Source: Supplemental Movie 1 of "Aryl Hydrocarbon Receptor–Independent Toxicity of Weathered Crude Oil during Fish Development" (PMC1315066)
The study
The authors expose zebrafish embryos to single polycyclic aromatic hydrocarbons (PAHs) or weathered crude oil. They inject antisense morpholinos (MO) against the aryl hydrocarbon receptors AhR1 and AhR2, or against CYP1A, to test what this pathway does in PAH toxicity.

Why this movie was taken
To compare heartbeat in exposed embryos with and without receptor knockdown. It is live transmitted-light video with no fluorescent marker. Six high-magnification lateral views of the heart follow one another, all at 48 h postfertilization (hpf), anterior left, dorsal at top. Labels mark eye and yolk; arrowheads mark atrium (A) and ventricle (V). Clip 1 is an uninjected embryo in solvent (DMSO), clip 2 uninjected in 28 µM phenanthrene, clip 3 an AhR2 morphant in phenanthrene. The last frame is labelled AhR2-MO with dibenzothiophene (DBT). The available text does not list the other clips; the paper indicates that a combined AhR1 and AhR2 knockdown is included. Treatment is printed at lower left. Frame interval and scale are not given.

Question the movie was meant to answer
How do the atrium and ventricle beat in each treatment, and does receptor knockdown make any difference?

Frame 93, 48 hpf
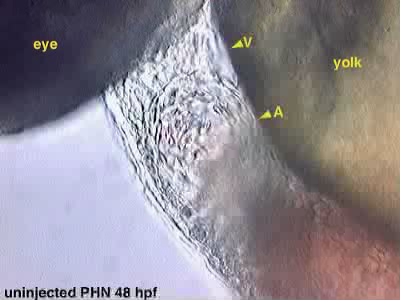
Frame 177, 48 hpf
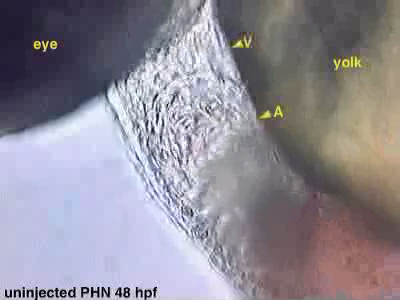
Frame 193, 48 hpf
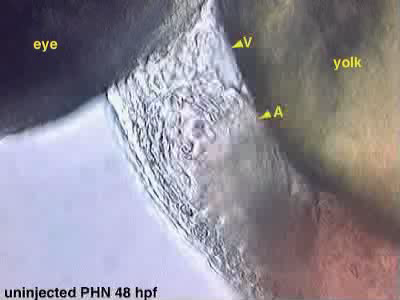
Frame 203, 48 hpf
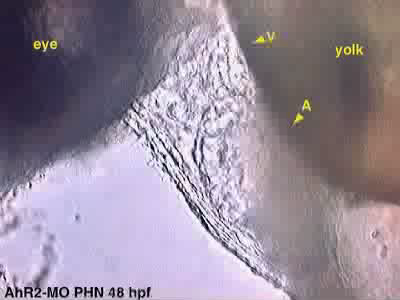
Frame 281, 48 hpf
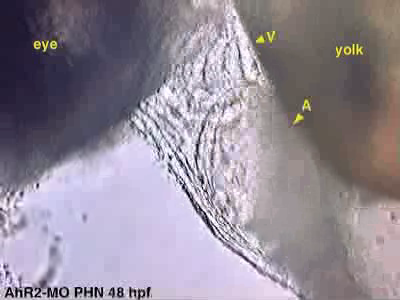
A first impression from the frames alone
Knockdown hearts pair a faster atrium with worse conduction, so pacemaker slowing and atrioventricular block may be separable. Approximate counts in the notes run the same way for both compounds. In phenanthrene the uninjected atrium cycles about every 5.3 frames with steady two-to-one conduction, while both morphant atria cycle about every 4 to 5 frames, close to the control's 4.7, with higher block. In DBT the uninjected atrium takes about 6.2 frames with two-to-one, and the AhR2 morphant about 5.6 with two-to-one then four-to-one. The summary explains the worse block by slower clearance of the compound. A different reading is that receptor loss spares the pacemaker, and the faster atrial train then reaches a ventricle or canal with an unchanged long recovery time, so more beats drop. A higher internal dose would be expected to slow the atrium further, which is not seen. Rate alone cannot explain the longest gaps, because the phenanthrene AhR2 morphant also conducts once after only about 10 frames. There is one embryo per condition and the frame rate is assumed constant.

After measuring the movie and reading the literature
Faster atria in knockdown hearts: suggestive, not established
In three zebrafish embryos exposed to a single oil compound and lacking AhR2 (one also lacking AhR1), the upper heart chamber beats about 10-20% faster per video frame than in the one receptor-intact embryo given the same compound, but with one embryo per condition, no unexposed knockdown embryo and no frame rate this may be chance, and it does not simply explain why these hearts drop more beats.

Phenanthrene and dibenzothiophene make embryonic fish hearts drop ventricular beats. The first reader noticed that hearts lacking AhR2, which drop more beats, also seem to have a faster atrium, and suggested that the faster atrium causes the dropped beats. The decisive tests - many embryos, unexposed morphants, a known frame rate, pacing and tissue PAH - cannot be run on this movie.

The atrium is faster in 3 of 3 exposed morphants than in the one uninjected embryo given the same compound. Periods in file frames are 4.71 in solvent, 5.35 in uninjected phenanthrene, 4.64 in the AhR2 morphant, 4.29 (second peak 4.77) in the double morphant, 6.25 in uninjected DBT and 5.60 in the DBT morphant. Only two of the three are near or below the control. Two-frame sampling leaves the phenanthrene morphants near the resolution limit, and the authors' beat counts were used to choose between aliases. Clip 3 has an unlabelled discontinuity at frame 283.

Block is worse in all three morphant clips. Uninjected hearts are 2:1. Ventricular gaps reach 34 frames in the double morphant, 32 in the AhR2 morphant and 22 in the DBT morphant.

The simple causal reading does not fit. An unchanged recovery time must be below two uninjected cycles, 10.7 frames in phenanthrene and 12.5 in DBT. Morphant atria should then conduct at 3:1 or better, with gaps of at most about 15 and 18 frames. Seven of 13 gaps are longer: 4 of 4, 2 of 3 and 1 of 6 by clip. Six gaps fit, five of them in the DBT morphant, whose single long gap is the least secure. So the argument is strong for phenanthrene and weak for DBT. Worse conduction, or concealed conduction, is inferred, not shown.

Whether receptor loss spares the pacemaker cannot be told. This ordering would arise by chance about one time in six. The double morphant's main peak is faster than control, which sparing alone would not predict. Other movies contain no knockdowns; among their four oil-exposed clips two are slower than control, one equal and one 8% faster, and controls in two movies differ 1.6-fold.

The paper reports worse block, says the dose response was not quantified, and favours lost CYP1A protection; I found no atrial rates by genotype (Figure 1). Block with bradycardia from IKr inhibition, and temperature-dependent block, are established. What remains new is a direction seen in three embryos: a cheap test for high-speed recording, not a finding.

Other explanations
1) Spared pacemaker, faster train meets an unchanged recovery time (first reader). For: direction 3 of 3; 6 of 13 gaps fit. Against: 7 of 13 gaps too long; survives only with concealed or decremental conduction added. About 7%. 2) Pacemaker spared and conduction independently worse. For: direction; 2 of 3 morphants near or below control period while their block is highest. Against: DBT morphant remains slow; the double morphant's main peak is 9% faster than DMSO, more than 'sparing' predicts; no unexposed morphants. About 18%. 3) Baseline morpholino effect on rate. For: the double morphant faster than control. Untestable, about 10%. 4) Different capture or playback rate between clips (part of the 65%). For: control hearts in Movies 3 and 4 differ 1.6-fold in frames per beat (3.02 at 39 hpf, 4.85 at 42 hpf), probably too much for stage alone (inference). Against: no direct evidence within Movie 1; cannot change conduction ratios. 5) Warmer stage raising rate and block together (part of the 65%). Temperature-dependent 2:1 block is documented in breakdance mutants. Untestable. 6) Aliasing: excluded for uninjected exposed clips; in PHN morphants it could only make the atrium faster.

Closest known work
Nearest: PMC1315066 (opened), same embryos: worse block reported, atrial rate not given in what was read. What is left as new is only the direction of atrial rate in 3 embryos. PMC7829948 (opened in part): phenanthrene inhibits IKr in zebrafish ventricular myocytes and shortens action potentials; cites IKr inhibition giving 2:1 block, and block with bradycardia after phenanthrene in embryos; no receptor knockdown in passages read. PMC7844309 (opened in part): review; hERG blockers give bradycardia and 2:1 block; breakdance block comes from prolonged ventricular repolarisation and depends on temperature and stage. PMC5282528 (abstract only): phenanthrene and fish heart function. PMC3252317 (abstract only): ahr2 mutant, possible source for unexposed heart rate, not checked. Incardona 2004 (dose series of bradycardia and block) not read; it could contain relevant rates.

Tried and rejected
Whole-frame PCA mixes the chambers. Single atrial beats could not be marked at about 2.2 samples per beat, so spectra were used. Ventricular ROI components are not cleanly ventricular (second used in AhR1+2-MO, first in AhR2-MO), and beats were not scored blind. Within-clip test of rate against block: the double morphant gives long gaps both early (period about 4.0-4.5: gaps 34, 22) and late (about 4.6-4.9: gaps 30, 24), and the DBT morphant's long gap has period 5.4-5.6, inside its 2:1 range of 5.2-6.0; weak, because windows overlap and some sit on the Nyquist limit. Loop and splice search: no loop, one discontinuity. Movie 2 gave no heartbeat peak. Literature searches 24-28, 33, 34, 37, 38 returned no paper giving atrial rate in PAH-exposed AhR2 morphants; search covers open titles and abstracts only. The source paper was consulted before the last measurements.

